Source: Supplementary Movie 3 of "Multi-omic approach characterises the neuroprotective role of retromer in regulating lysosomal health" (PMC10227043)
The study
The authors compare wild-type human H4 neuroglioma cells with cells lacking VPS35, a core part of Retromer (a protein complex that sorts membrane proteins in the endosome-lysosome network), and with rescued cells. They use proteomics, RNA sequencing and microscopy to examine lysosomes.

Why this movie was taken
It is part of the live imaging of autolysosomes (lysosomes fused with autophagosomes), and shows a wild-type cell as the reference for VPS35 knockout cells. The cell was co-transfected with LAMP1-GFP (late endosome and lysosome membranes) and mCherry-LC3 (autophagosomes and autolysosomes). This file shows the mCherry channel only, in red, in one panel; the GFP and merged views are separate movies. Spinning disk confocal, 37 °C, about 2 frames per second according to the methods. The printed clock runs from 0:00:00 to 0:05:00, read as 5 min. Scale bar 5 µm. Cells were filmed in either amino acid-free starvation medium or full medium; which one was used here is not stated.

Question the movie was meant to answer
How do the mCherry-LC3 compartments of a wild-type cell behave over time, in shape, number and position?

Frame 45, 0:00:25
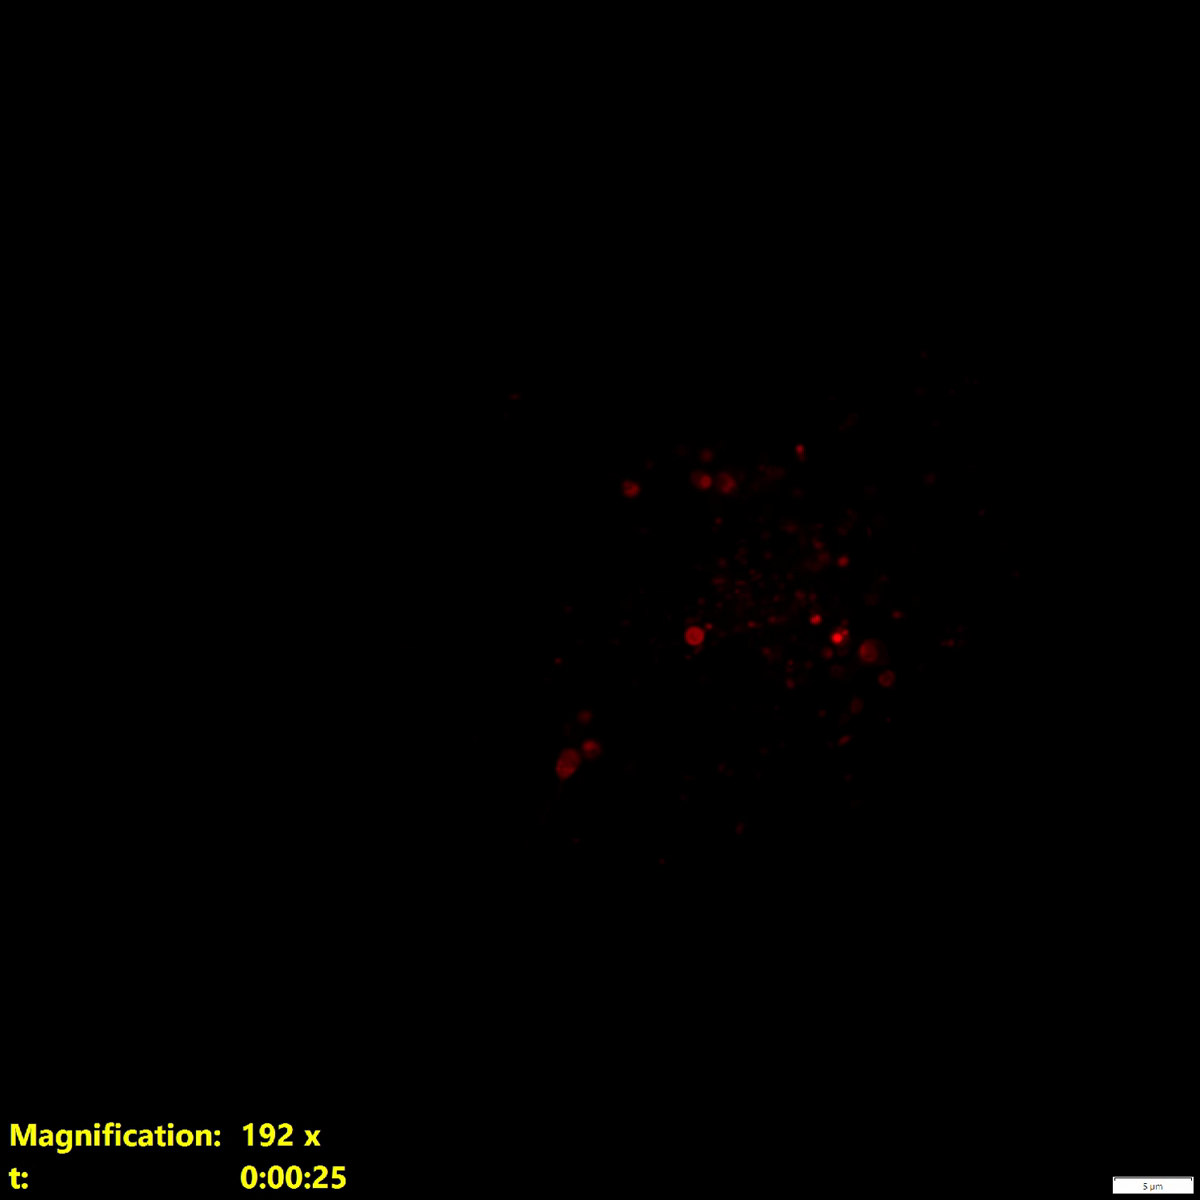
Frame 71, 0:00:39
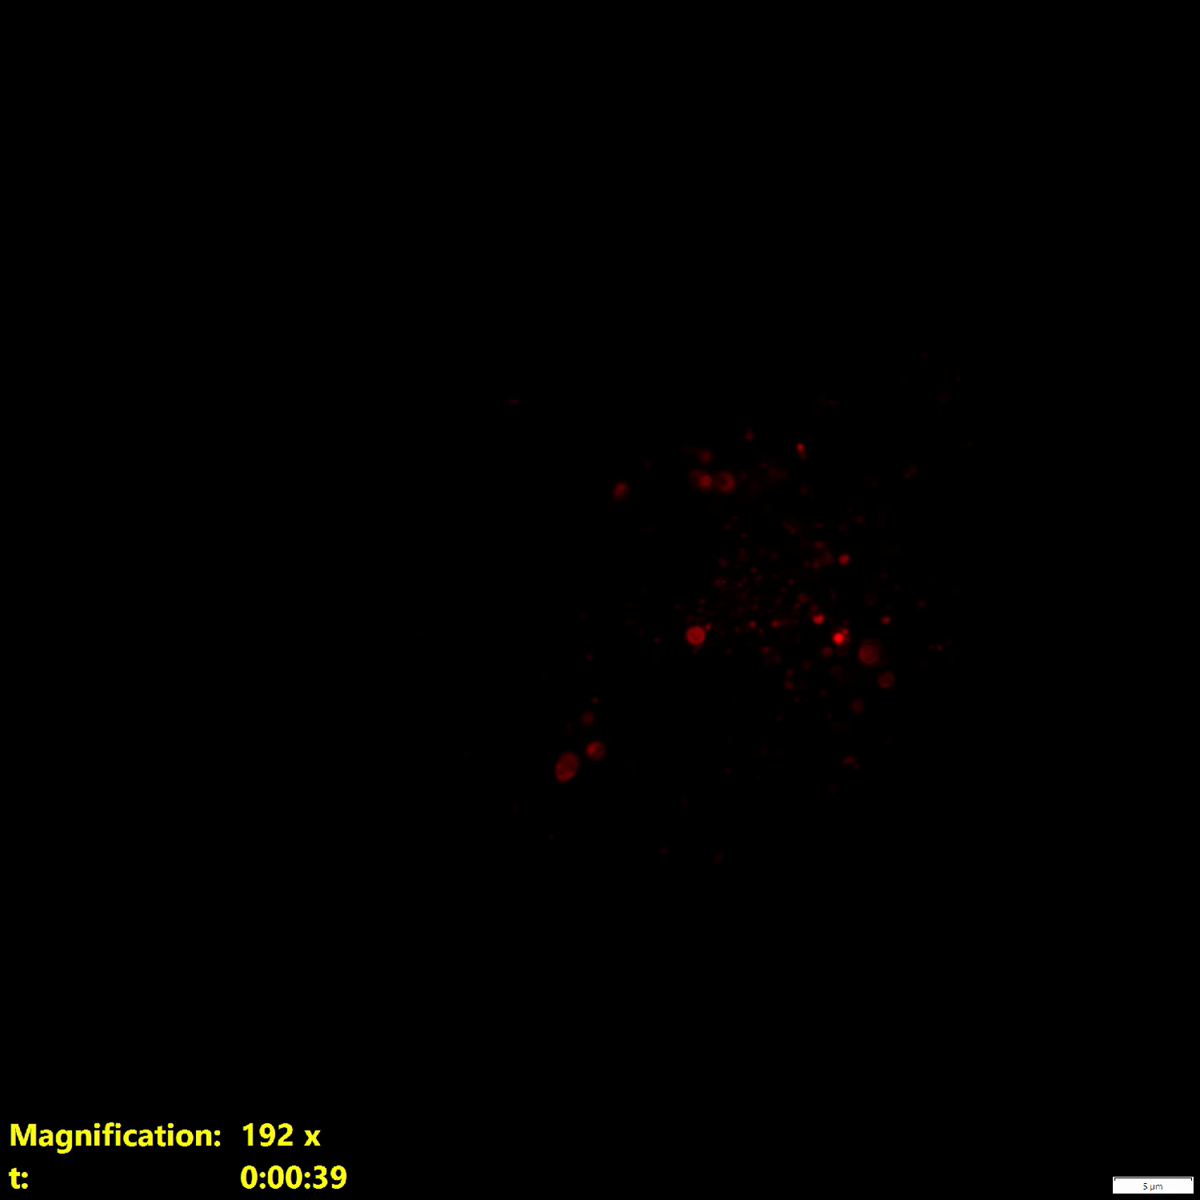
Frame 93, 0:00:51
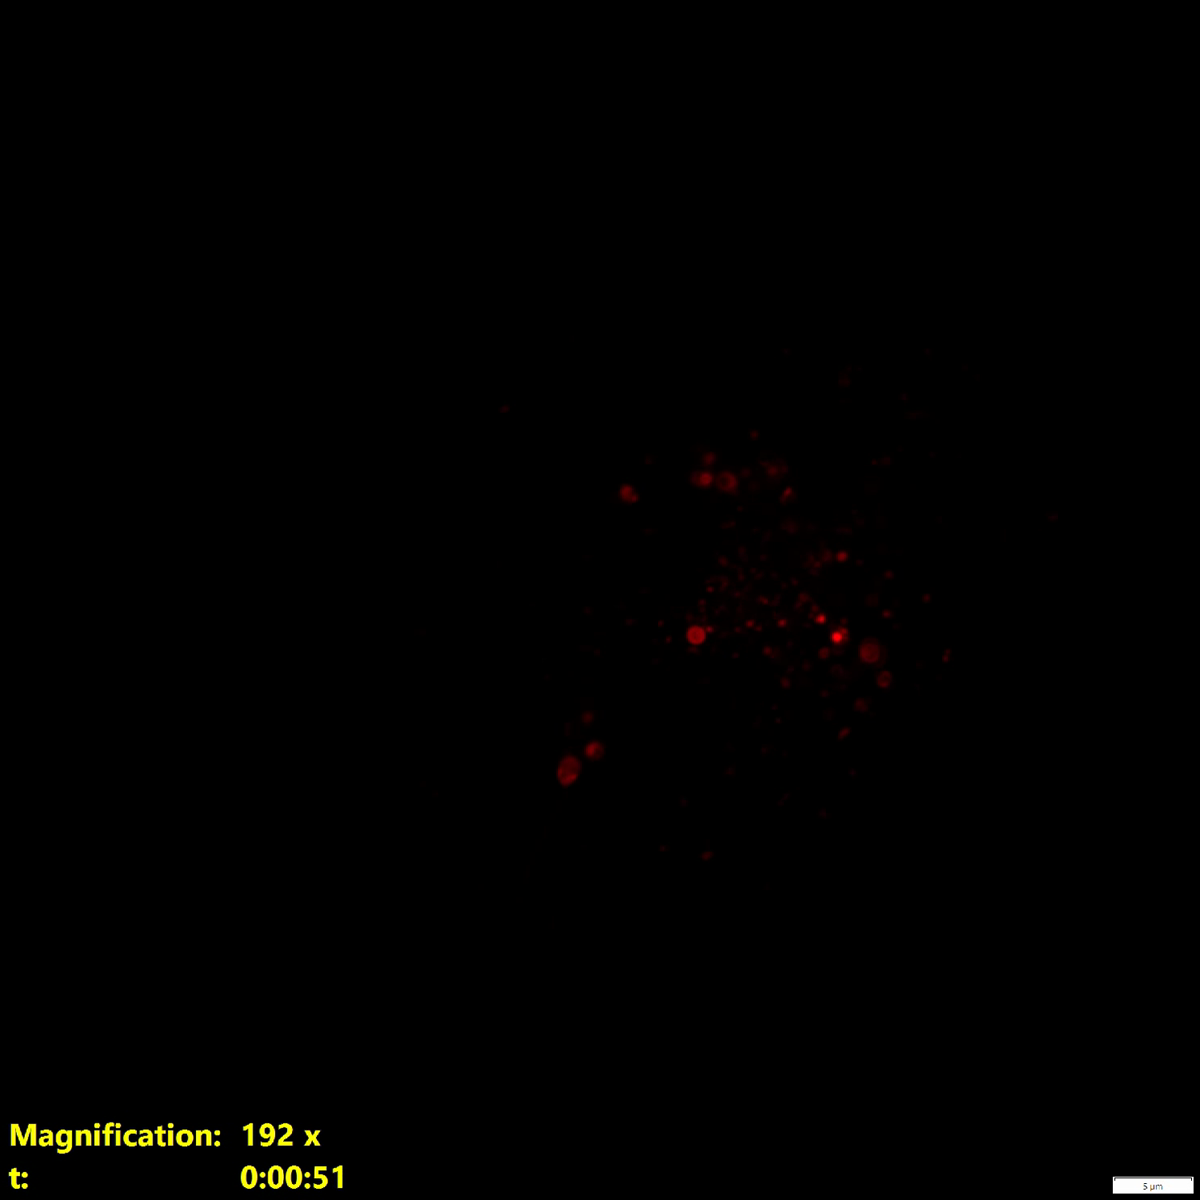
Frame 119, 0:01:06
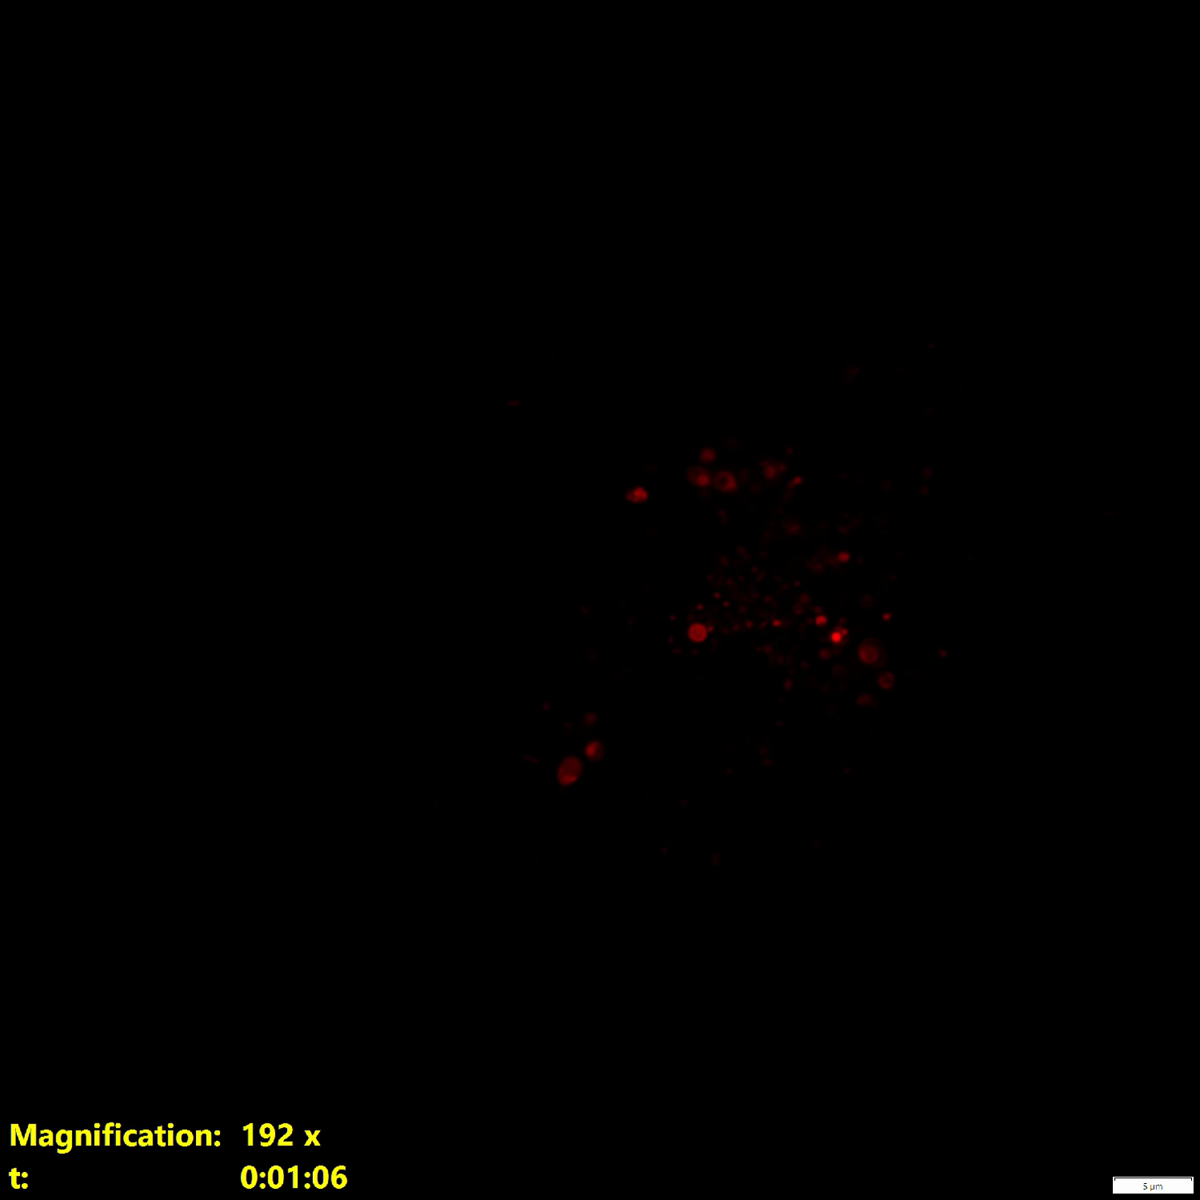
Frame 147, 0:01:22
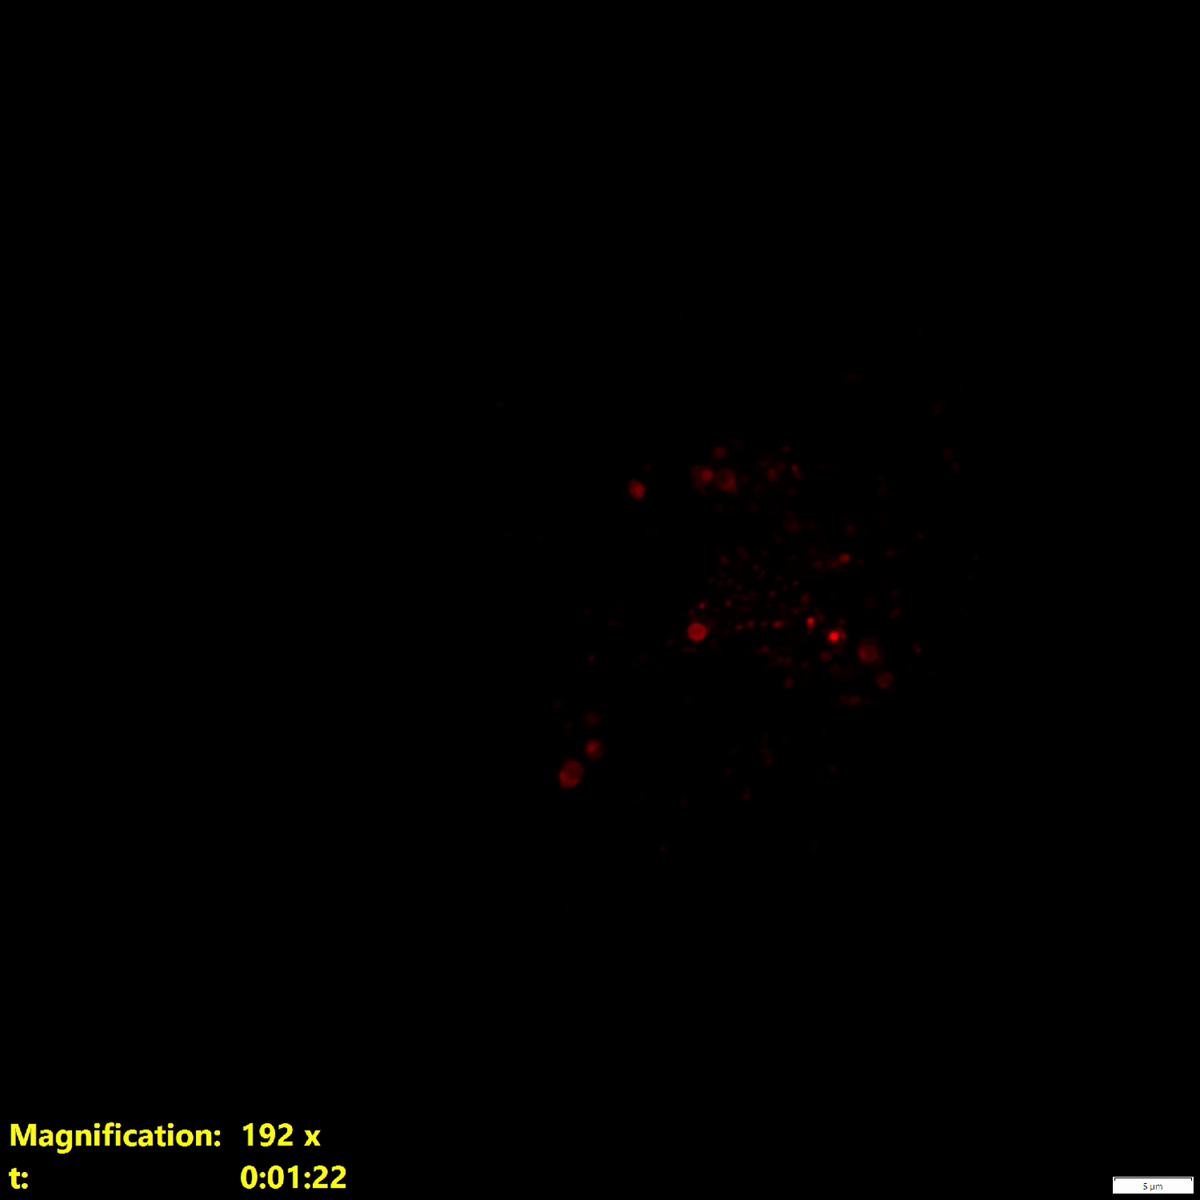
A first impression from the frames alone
MCherry-LC3 nearly disappears from the long tubule and returns each time it shortens. Seen: the process is dim or undetectable in mCherry from about 0:39 to 1:22 while the LAMP1 view shows it at 10-11 µm. It becomes visible after the 1:27 recoil and is thick and bright during retraction at 2:12 and 3:23. Inference: either pure geometry (a thinner tube holds less lumen) or partial exclusion of luminal LC3 at the neck, which would separate membrane protein from degraded content. The return of signal on shortening favours geometry but does not exclude sorting. Practical consequence: an LC3-only movie undercounts long tubules, which could bias wild-type versus knockout comparisons.

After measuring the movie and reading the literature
Lysosome tubule loses content signal when stretched
In one tube on one digestive compartment, the inner mCherry-LC3 signal faded about as the square of the membrane signal when the tube grew longer and came back when it shortened, which fits simple narrowing of the tube, although clipping of dim pixels in the video could produce a similar curve.

Limits first: this is one tubule on one organelle in one cell, in clipped 8-bit video with 1-6 grey levels of mCherry. No luminal dextran, direct width or second organelle could test the cause, and the knockout close-ups sampled show no comparable tubule.

A wild-type H4 autolysosome holds a long outward tubule. The first reader saw its mCherry-LC3 vanish as it lengthened and return as it shortened. I traced it in the paired LAMP1-GFP and mCherry close-ups and took its length from the full-field GFP movie.

Seen: as the tubule grows from about 6 to 10-12 µm, mid-tubule mCherry falls about four-fold (45-52 to 11-15 units), then trebles to 35 on the recoil near 1:26-1:34. The other two named shortenings, 2:12 and 3:23, look thick and bright by eye. The dimmest tubule is still above a displaced control line (0.4±2.0). It is blank in Movie 3 because dim pixels there are clipped or compressed away. LAMP1 dims too, about two-fold, which the reader missed.

Inferred: bleach-corrected mCherry scales with GFP to the power 2.1 (34 bins, 95% 1.8-2.5, not corrected for autocorrelation). A narrowing tube predicts 2. Mid and distal mCherry overlap when long, giving no sign of a barrier, and GFP width is steady, against defocus.

Against a clean geometric story: the reduced-major-axis slope is 2.4 (2.0-2.9); mCherry over GFP squared is higher in the first 48 frames; length exponents (-0.68, -1.68) lie between fixed area and fixed volume; and my rough lumen estimate gives an implausible 3-4-fold enrichment unless the tube is wider than assumed. A straight line with a 2.4-grey-level offset fits as well as a square law. Clipping should narrow the dim tubule and the measured width does not narrow, but compression weakens that test. Weak selective exclusion remains possible.

The paper calls these LC3- and LAMP1-positive tubules and says tubulation maintains compartment volume. Fig. 7d shows mCherry much fainter than GFP in a tubule of what appears to be this organelle, without comment; Supplementary Fig. 10 shows LC3-positive tubules. LC3 being weak in autolysosome tubules is reported (PMC10002637), as is mCherry in over 90% of LAMP1 tubules (PMC4585463); volume-to-membrane ratio as a width measure is established (PMC5529290). New is only the reversible length dependence.

An LC3-only movie can miss long tubules. Fig. 7d arrows its tubules in LAMP1, so whether this biases the wild-type versus knockout comparison was not tested.

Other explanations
(1) Display offset/clipping that steepens a proportional loss (about 18% as main cause of the square law). For: mCherry = 3.07 x GFP - 0.43 (offset ~2.4 grey levels) fits as well as or slightly better than a square law (RSS 0.54 with one more parameter vs 0.58; proportional 0.80); background clipped to zero. Against: clipping should narrow the dim tubule, yet mCherry FWHM stays 8.3-10.9 px, widest (10.4-10.9) in the two dimmest bins; codec smoothing weakens this test. It certainly explains part of the blank tubule in Movie 3. (2) Selective exclusion of luminal mCherry (~10%). For: slope slightly above 2, fall in mCherry/GFP squared after frame 48, mCherry recovery lagging GFP by at most ~3 frames (correlation 0.860 at lag 0, 0.862 at 3). Against: reversible, no neck-to-distal step, no estimated depletion. Weak exclusion cannot be ruled out without dextran. (3) Loss of LAMP1 density rather than radius: not separable here. (4) Defocus (<5%): would scale both channels alike and widen GFP; GFP FWHM is 6.3-7.3 px, smallest when longest. (5) Bleaching: core 70 to 53, ring 624 to 486 by frame 240, one-way, cannot give the return.

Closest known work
Nearest: PMC10002637 (opened, passages; RME-8 preprint, C. elegans neurons): LGG-1/LC3 'particularly weak and difficult to detect in the tubules' of LMP-1-positive autolysosomes. Same: LC3 dim in tubules relative to a membrane marker. Differs: rme-8 mutant, mNG::LGG-1, no length dependence in the passages read. PMC4585463 (opened, passages): same LAMP1-GFP/mCherry-LC3 pair in U2OS with VPS34 inhibitor; over 90% of LAMP1 tubules contain mCherry; also cites Sridhar 2013 that ALR tubules lack lysotracker and hydrolases. Differs: presence/absence only. PMC5529290 (opened, passages): in cardiac t-tubules, the volume-to-membrane dye ratio rises linearly with diameter; same principle, other organelle. PMC6697732 (opened, passages): autolysosome tubulation, nothing on this there. PMC12459091 (abstract only): lysosomal tubulation. Left as new: only the reversible within-tubule dependence on length and its ~square relation to LAMP1, in one organelle.

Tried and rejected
Main-movie crop first set on another organelle. First close-up tracer lost the tubule after ~frame 225; its later values are not used. First length tracer failed after frame 169, reseeded in a check. No duplicated frames. Square law vs linear offset not separable by fit. KO comparison not possible in Movies 11-12. Not done: block bootstrap for autocorrelation, simulation of clipping through the codec, quantification of the second tubule and of frames after 240.

